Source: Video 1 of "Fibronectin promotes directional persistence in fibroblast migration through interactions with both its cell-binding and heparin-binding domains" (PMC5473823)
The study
The authors film single rat embryonic fibroblasts of the REF52 line on culture plastic coated with fibronectin (FN), FN fragments or chemically treated FN, without external gradients, and test what influences cell speed and directional persistence.

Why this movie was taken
It belongs to the test of the FN that the cells make themselves. Cellular FN contains the extra domain A (EDA-FN), unlike the plasma FN used as coating. Two panels, phase contrast, no fluorescent marker. Left, labelled "FN": cells on an FN coating, taken to be the control. Right, labelled "siRNA EDA-FN": cells treated with siRNA against EDA-FN, also on FN coating; which of the two siRNA sequences was used is not stated. According to the methods, imaging starts about 4 h after plating, with a 10x objective, in supplemented medium. The printed clock runs from 00:00 to 16:00 (hours:minutes) over 49 frames, about 20 min per frame. Scale bars 100 µm.

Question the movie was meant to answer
How do the shape and movement of the cells compare between control and EDA-FN siRNA-treated fibroblasts on an FN coating over 16 h?

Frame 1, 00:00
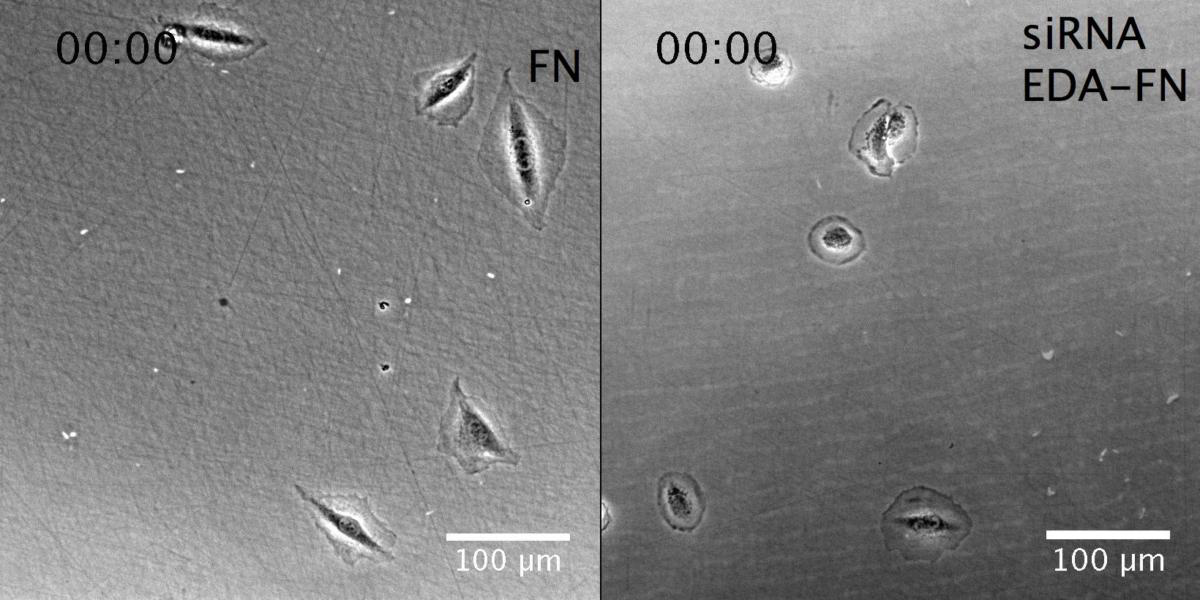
REF52 fibroblasts crawl by pushing out actin-rich lamellae, gripping fibronectin (FN) through integrins, mainly α5β1 and αv types, and using actomyosin to pull the body forward and release the rear. Directional movement requires a cell to break symmetry: protrusion must concentrate at one side while the others are held quiet. The cells here have no external gradient, so any polarity must come from within, or from matrix they lay down themselves. In other work, REF52 cells on an FN coating remodel it and deposit their own FN as they start to move (PMC4796868); fibroblast-made FN includes EDA forms, which the siRNA should deplete while leaving the coating available for adhesion. The experiment therefore asks whether self-made FN adds something that the coating cannot.

About 4 h after plating, cells in both panels have attached, but their shapes differ. The five control cells are already elongated or triangular, with a thick body drawn out along an axis, pointed corners and thin lamellae along the flanks. Among siRNA-treated cells, two small ones have a lamella encircling the central body, as in isotropic spreading, and one near the top is still bright and rounded, so barely spread. Beside it, two thick bodies separated by a cleft, each with its own lamella, are probably two cells in contact. The lower-right cell has an elongated body inside a broad, rounded lamella. This suggests weaker polarization without EDA-FN, but slower spreading or a small sample could explain it too, and one frame says nothing about migration.

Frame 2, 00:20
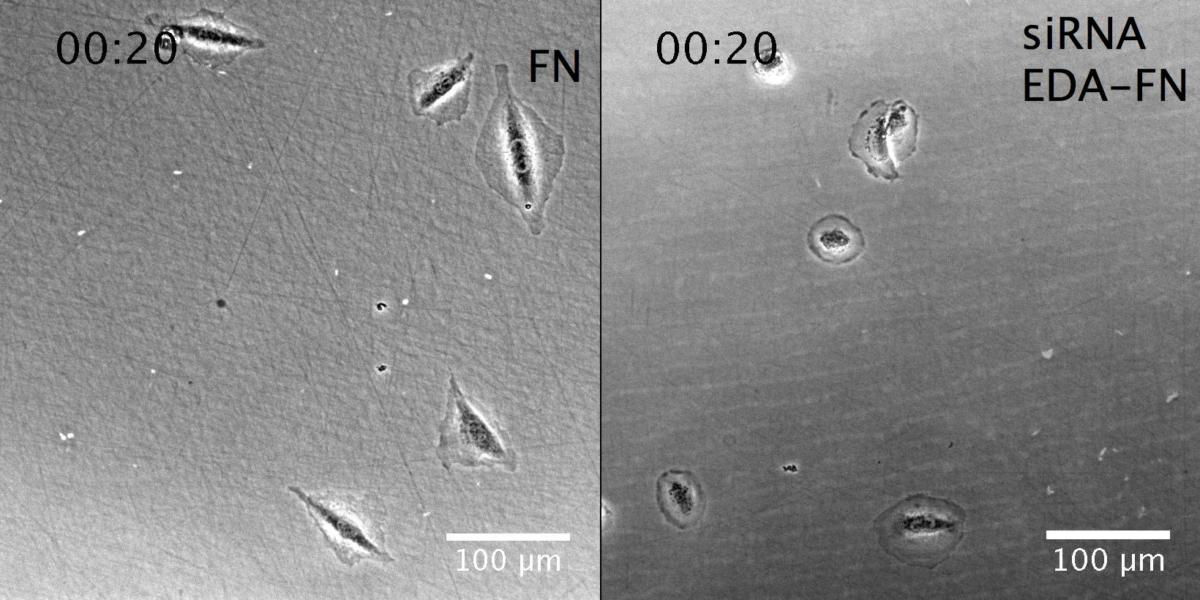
Control fibroblasts are remodelling their edges rather than travelling: after allowing for a slight drift of the field, shared by the debris, their bodies have barely moved in 20 min. In the triangular cell, the lamella between the two lower corners has drawn in and straightened while those corners push out, so its lower edge now looks stretched between two anchored points. The lowest control cell has redistributed its upper-flank lamella, advancing one part and pulling in the corner near its lower tip. The large spindle cell has instead widened both pointed ends into blunt tips, so it is protruding at two poles and has not chosen a front. Probably Rac-driven actin assembly persists at some edges while Rho-driven contraction pulls in others.

The small siRNA-treated cells keep their encircling lamellae and stay in place. The lower-right one has even become smoother in outline, its corners filled in, which fits protrusion all round the edge. The touching pair keeps its cleft, and the uppermost cell remains rounded and bright. This fits weaker symmetry breaking, but delayed spreading remains possible.

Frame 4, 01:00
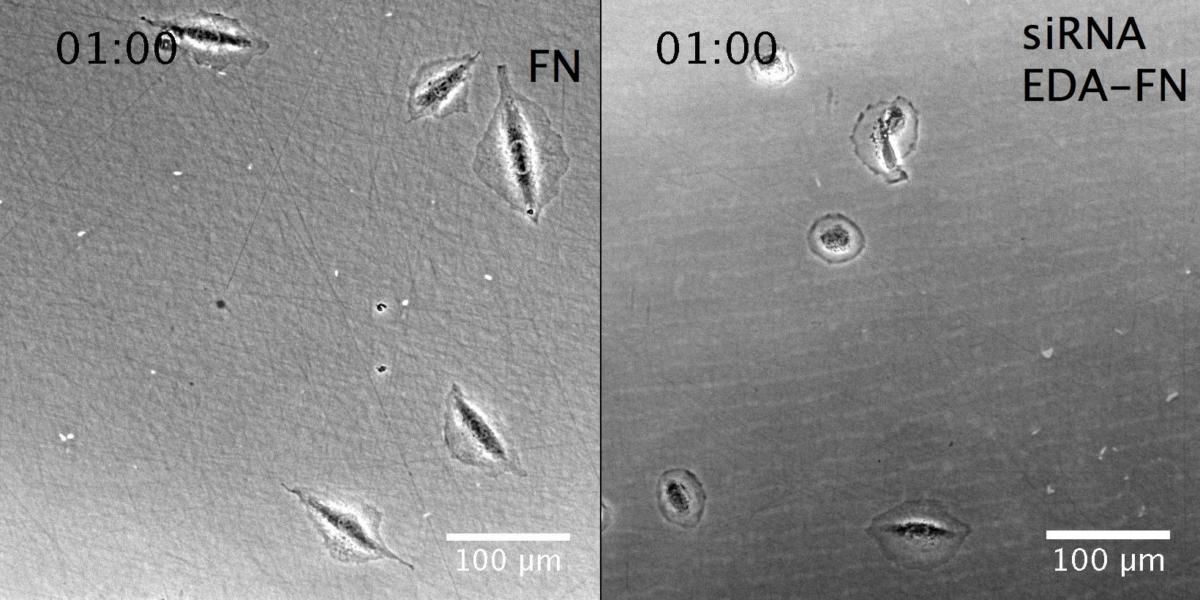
One siRNA-treated fibroblast is now breaking its round symmetry, so depletion, whose extent the movie does not show, does not prevent elongation. The lower-right cell grows two small opposed points by 00:40, and by 01:00 these are drawn out and joined by a body compacted into a straight bar, with more lamella below than above. Probably adhesions at the two points anchor contractile actin bundles while tension straightens the edge between them. This gives delayed spreading some support, at least for this cell. The two smaller siRNA-treated cells keep their complete lamellar rings. In the touching pair, one cell compacts its body into a bar along the line of contact and pushes a small lip past its neighbour's lower end.

Control cells are still reshaping in place. The triangular one has pulled in its lower-left corner and become a spindle with one broad flank, while the lowest has lengthened its lower-right tail and keeps lamella on both flanks. Neither group shows clear net migration yet.

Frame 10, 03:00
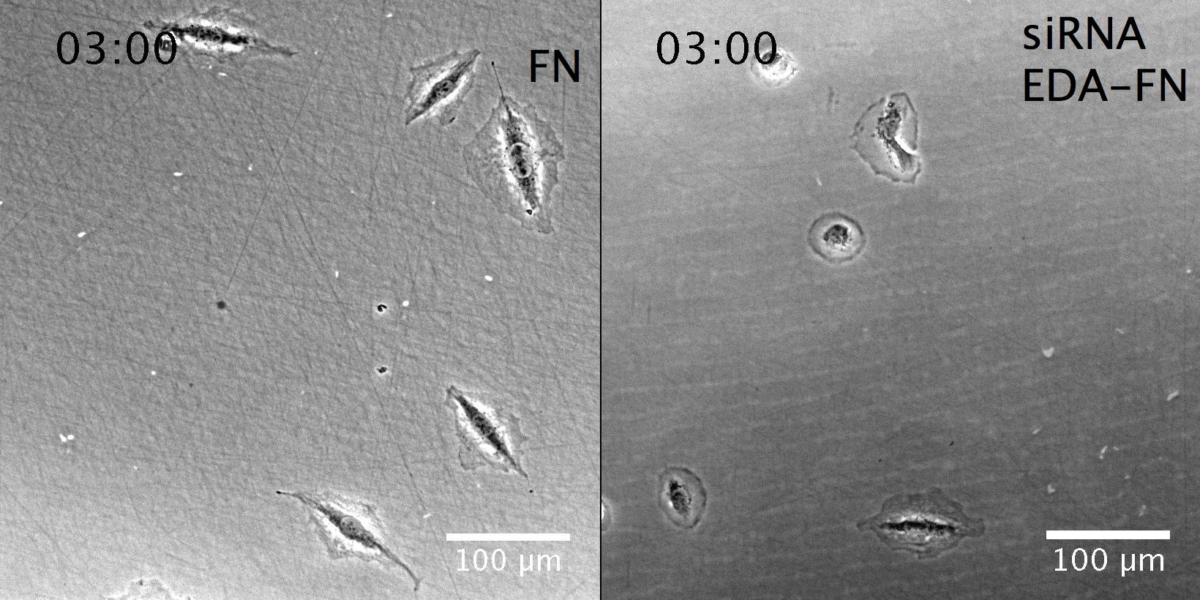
Control fibroblasts keep cycling between extending and retracting their edges around bodies that travel little, so elongation has not yet become sustained migration. The formerly triangular cell narrows into a spindle by 02:00 and draws its lower tail into a thread. By 03:00 this tail has shortened, leaving a dark speck beyond its tip, while lamella spreads again on both flanks. Probably contraction outpulled the tail's adhesion and tore off a scrap of membrane. The lowest cell lengthens at both ends, whereas the large spindle thins its upper tail and keeps broad flanks. Another control cell begins entering from below.

The lower-right siRNA-treated cell lengthens further between its two points, but its protrusion shifts from the lower flank toward the upper one. It has thus gained an axis without a stable front. In the touching pair, the bar-shaped body swings along the contact line and its lamella now wraps under the neighbour, so contact probably limits where each cell can protrude. The two small cells keep their rings and the uppermost stays rounded after three hours, which makes a brief spreading delay less likely for these cells.

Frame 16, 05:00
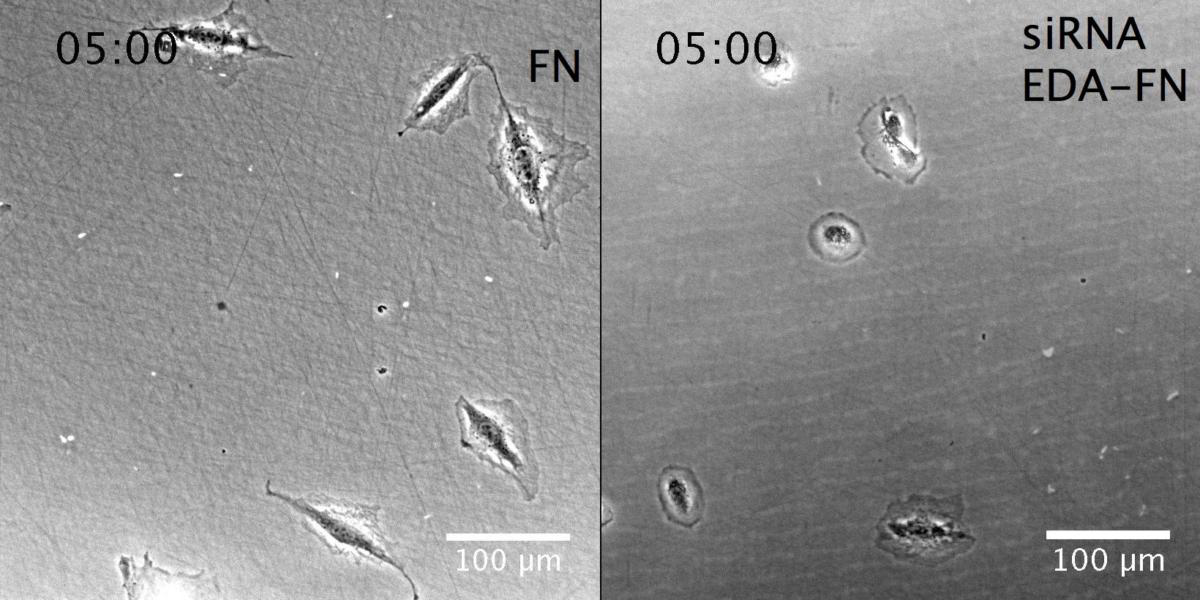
Competing protrusions in one control fibroblast are now resolving in favour of one side. The formerly triangular cell pushes a lamella from its lower-left flank until about 04:00, then this crumples into a dark fold and is pulled back to the body by 05:00, while the opposite flank and lower end broaden and persist. The body shifts about 10 µm toward the surviving lamella. Probably the losing lamella's adhesions did not mature enough to resist contraction; whether this side becomes a lasting front is still open. The large spindle thins its lower tail to a thread, respreads there and extends a jagged flank lamella, while its upper tail meets its neighbour's tip, so contact may now influence both.

The lower-right siRNA-treated cell rounds its outline again: its points lengthen until 03:40, then shorten as lamella spreads around most of the body. Its thick body nevertheless stays drawn out along the same line, so the points are reversible while an internal axis, perhaps held by stress fibres, persists. In the touching pair, the two lamellae still meet at a straight, sharp contact line. The small cells keep their rings, and the uppermost stays rounded.

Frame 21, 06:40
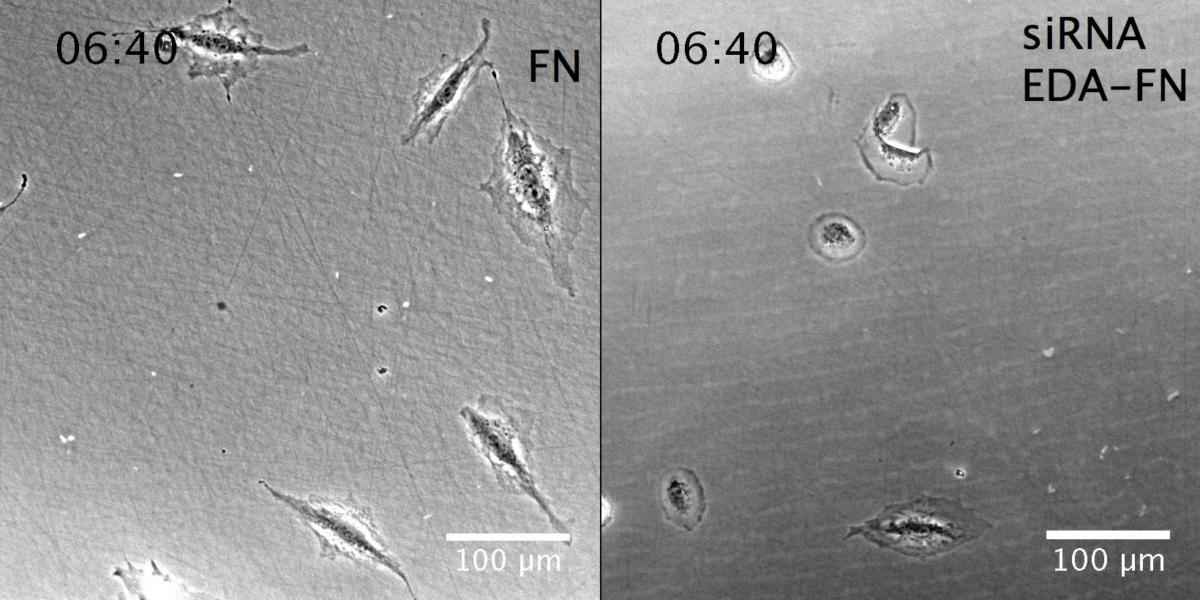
Two control fibroblasts now lengthen along one axis and start to shift that way, the nearest thing yet to directed movement. The large spindle pushes its lower end out about 40 µm, and its body follows by roughly 15 µm. Its upper tail is thin and ends in a dark knob, while the neighbour's tip extends past it. Contact may have biased this polarity, as in contact inhibition of locomotion, but the movie cannot show that. The formerly triangular cell extends its lower end even further, by nearly 50 µm, into a long taper as its flank lamella narrows, so the surviving flank was not a lasting front; its body follows by only about 10 µm. A thin, hooked process of another control cell reaches in from the side.

The lower-right siRNA-treated cell draws out two points again along its former axis, in line with the thick body that never lost that orientation, and makes no net travel; perhaps surviving adhesions and actin bundles guide it. In the touching pair, one body slides to the lower side and the contact line swings, opening a notch between the bodies. The two cells thus rearrange against each other without separating. The small ringed cells and the uppermost rounded one stay in place.

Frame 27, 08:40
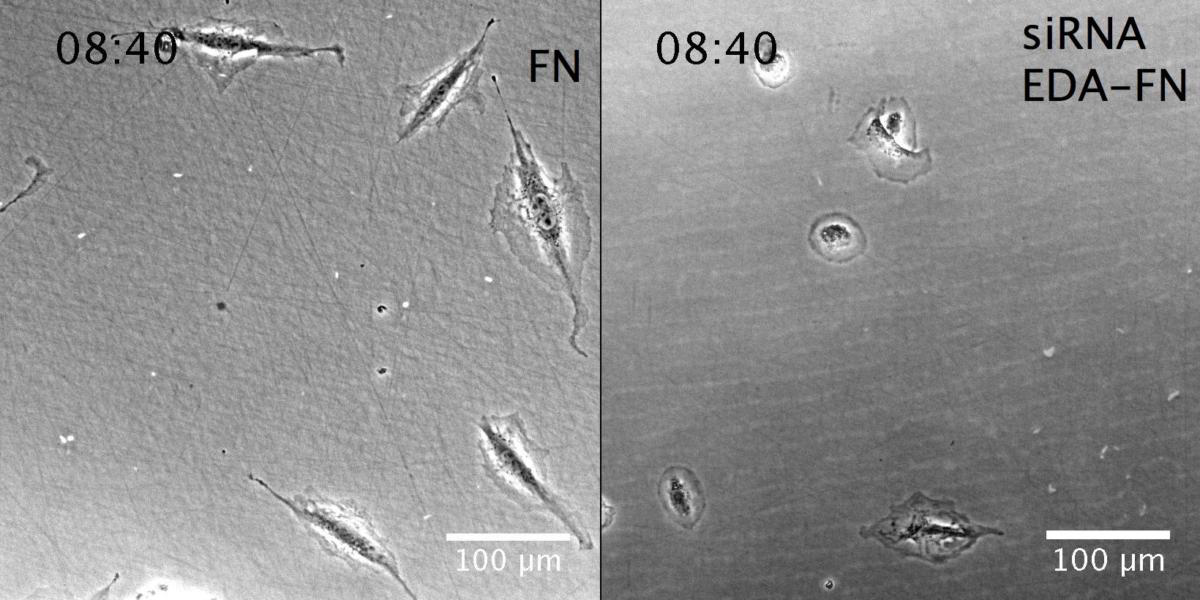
Control fibroblasts are turning elongation into slow, directed movement. The large spindle extends its lower end by about another 45 µm; its tip briefly fans out, then narrows, and the body follows by roughly 25 µm. Its upper tail tip stays put, so the tail stretches: the rear adhesion holds while the body advances, and may increasingly resist it. The formerly triangular cell moves more coherently, its body advancing about 20 µm while its upper end draws in by a similar distance; its lower tip gains ground mainly until 07:40, and lamella still spreads near the rear. The top control cell grows a long process to one side, mostly by 07:40, without its body clearly following.

The lower-right siRNA-treated cell keeps its axis, shortens one point and lengthens the other, shifting only 10 to 15 µm, with lamella on both flanks. In the touching pair, the lower body moves back along the contact line to its neighbour's other side and spreads a new lamella there, without either cell leaving. The small ringed and rounded cells remain in place too, so in this sample the difference is in movement as well as shape.

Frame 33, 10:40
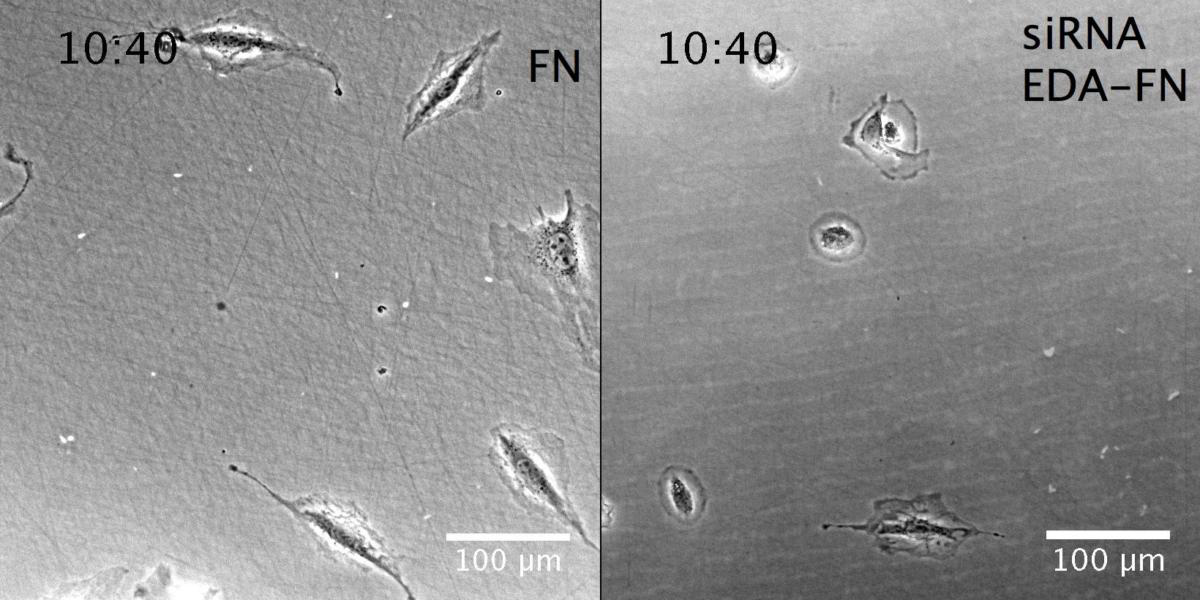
The large control spindle completes a migration step: its rear finally lets go. Its stretched upper tail holds until about 09:00 and is gone by 09:20, leaving a dark speck near its old anchor, probably a membrane scrap torn off with the adhesion. The body then advances roughly 25 to 30 µm in 80 min, about twice its average pace since 05:00, although it was already speeding up while anchored; the rear was thus probably a partial brake. Abrupt retraction of a narrow rear is typical of fibroblasts (PMC10881163). The trailing edge becomes concave, with short spikes, probably retraction fibres at remaining adhesions, while a broad lamella spreads from one flank and the leading process widens. Release thus also renews sideways protrusion, which may redirect the cell. The formerly triangular cell creeps about 10 µm further; the lowest lengthens its upper tail with little body movement.

The lower-right siRNA-treated cell extends a thin, knob-tipped process about 30 µm, but its opposite point and flank lamellae persist, so its body stays put. Bipolar elongation alone is not migration. The upper pair's two bodies lie side by side across a sharp cleft, still in contact. The small ringed cells and uppermost rounded cell remain in place.

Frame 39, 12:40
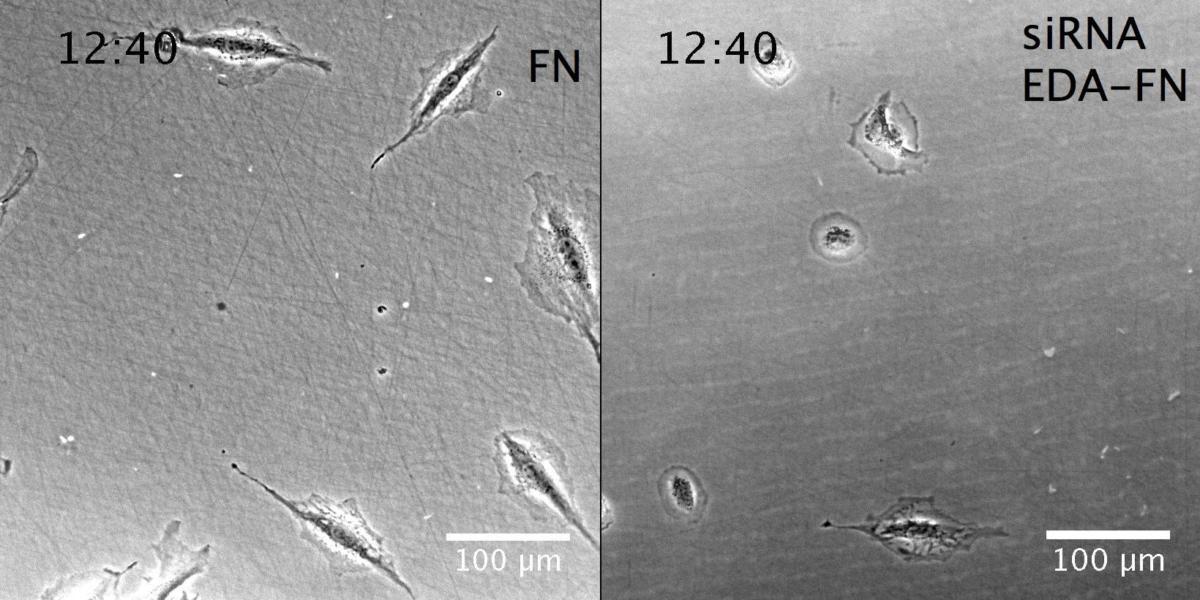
Control fibroblasts show that polarity is intermittent: the large spindle does not turn its rear release into a steady run. By 11:40 lamella has filled its concave trailing edge, and by 12:40 it reaches roughly 35 µm back beyond the old spikes toward the former tail, while the opposite-flank lamella partly draws in and the body narrows. Its nucleus creeps 5 to 10 µm forward, mostly by 11:40, then stops. Probably contraction at the rear eased after detachment, allowing Rac-driven protrusion to restart there.

The control cell above it extends its lower process by about 35 µm, mostly in two bursts, but its upper anchor holds and its body stays. The top cell loses the hooked end of its process within 20 min, then re-extends only a little. The hooked process reaching in from the side withdraws almost completely by 11:40, then regrows, and lamellae entering from below advance.

In the siRNA-treated lower cell, one point shortens and regrows while the body stays put. In the upper pair, one body slides along the contact to the lower end and presses against its neighbour, so the two briefly look like a single wedge, though their separate lamellar outlines persist and both bodies can be seen again by 12:40. The small ringed and rounded cells stay put.

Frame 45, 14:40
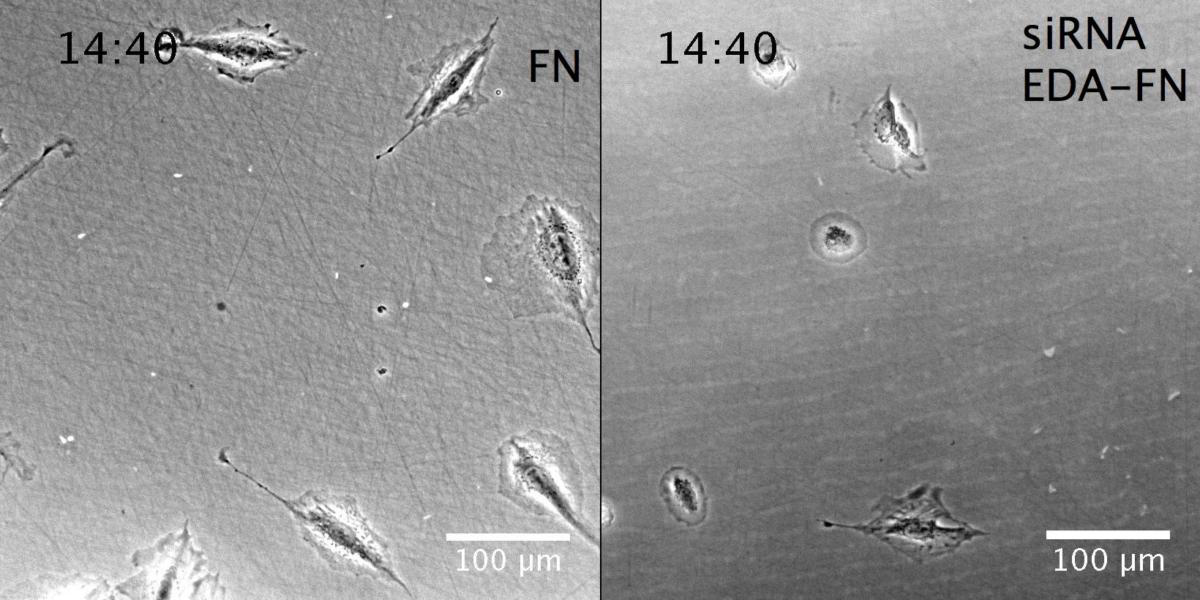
The large control spindle is reorienting rather than resuming its earlier course: the end that led its migration is now a tail. From about 13:20 its lamella spreads roughly 30 µm from the flank facing the open substrate, while the protrusion toward the former tail draws in and the old leading process thins to a thread. The nucleus follows the new lamella by about 10 µm, so the backward protrusion described earlier did not become the front. Probably Rac activity concentrates on this flank while contraction narrows the old front. Self-made FN could support such switching, but nothing here reveals the matrix.

The lowest control cell stretches its upper tail slightly, while the process that has been probing from the side extends again, by about 40 µm. The cell entering from below now brings part of its thick body into view behind its protrusions.

The siRNA-treated lower cell shortens one point by about 20 µm and enlarges one flank lamella, but its knob-tipped anchor and body stay put. The upper pair again shows two separate bodies on either side of its contact line. The ringed cells remain in place.

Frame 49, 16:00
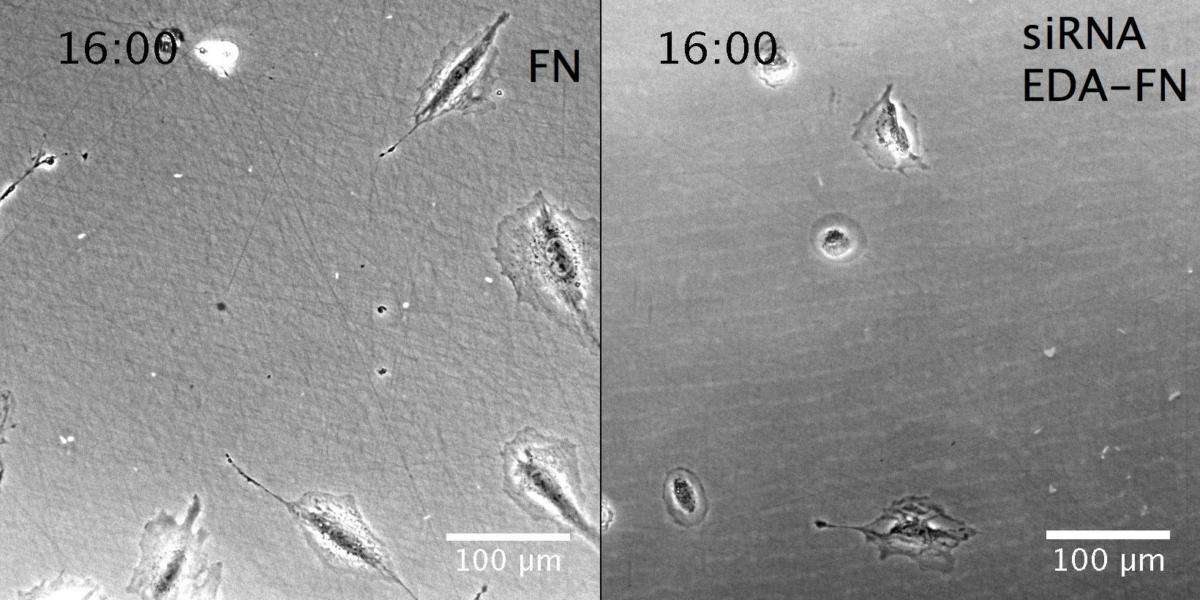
The top control fibroblast abandons its migratory shape: still spread at 15:40, it is a compact, bright body by 16:00. Probably RhoA-driven cortical contraction and adhesion disassembly rounded it for mitosis, but detachment or early death could look similar, and the movie ends before any division.

The process probing from the side forks by 15:20, then thins, beads and withdraws by 16:00, leaving a speck where one branch tip stood. Its probing did not become a lasting front. The large spindle's flank lamella draws back about 10 µm with a scalloped edge, so its new front is also unstable, while the cell entering from below carries its body about 10 µm further in behind its advancing protrusion.

The siRNA-treated lower cell blunts its free point and spreads lamella around its body, held by the same knob-tipped process. The touching pair and the ringed cells never left. Over 16 h, only controls made a clear migration step, consistent with EDA-FN supporting polarity, though few cells were filmed, depletion is unverified, and poor health of the rounded cells remains possible.

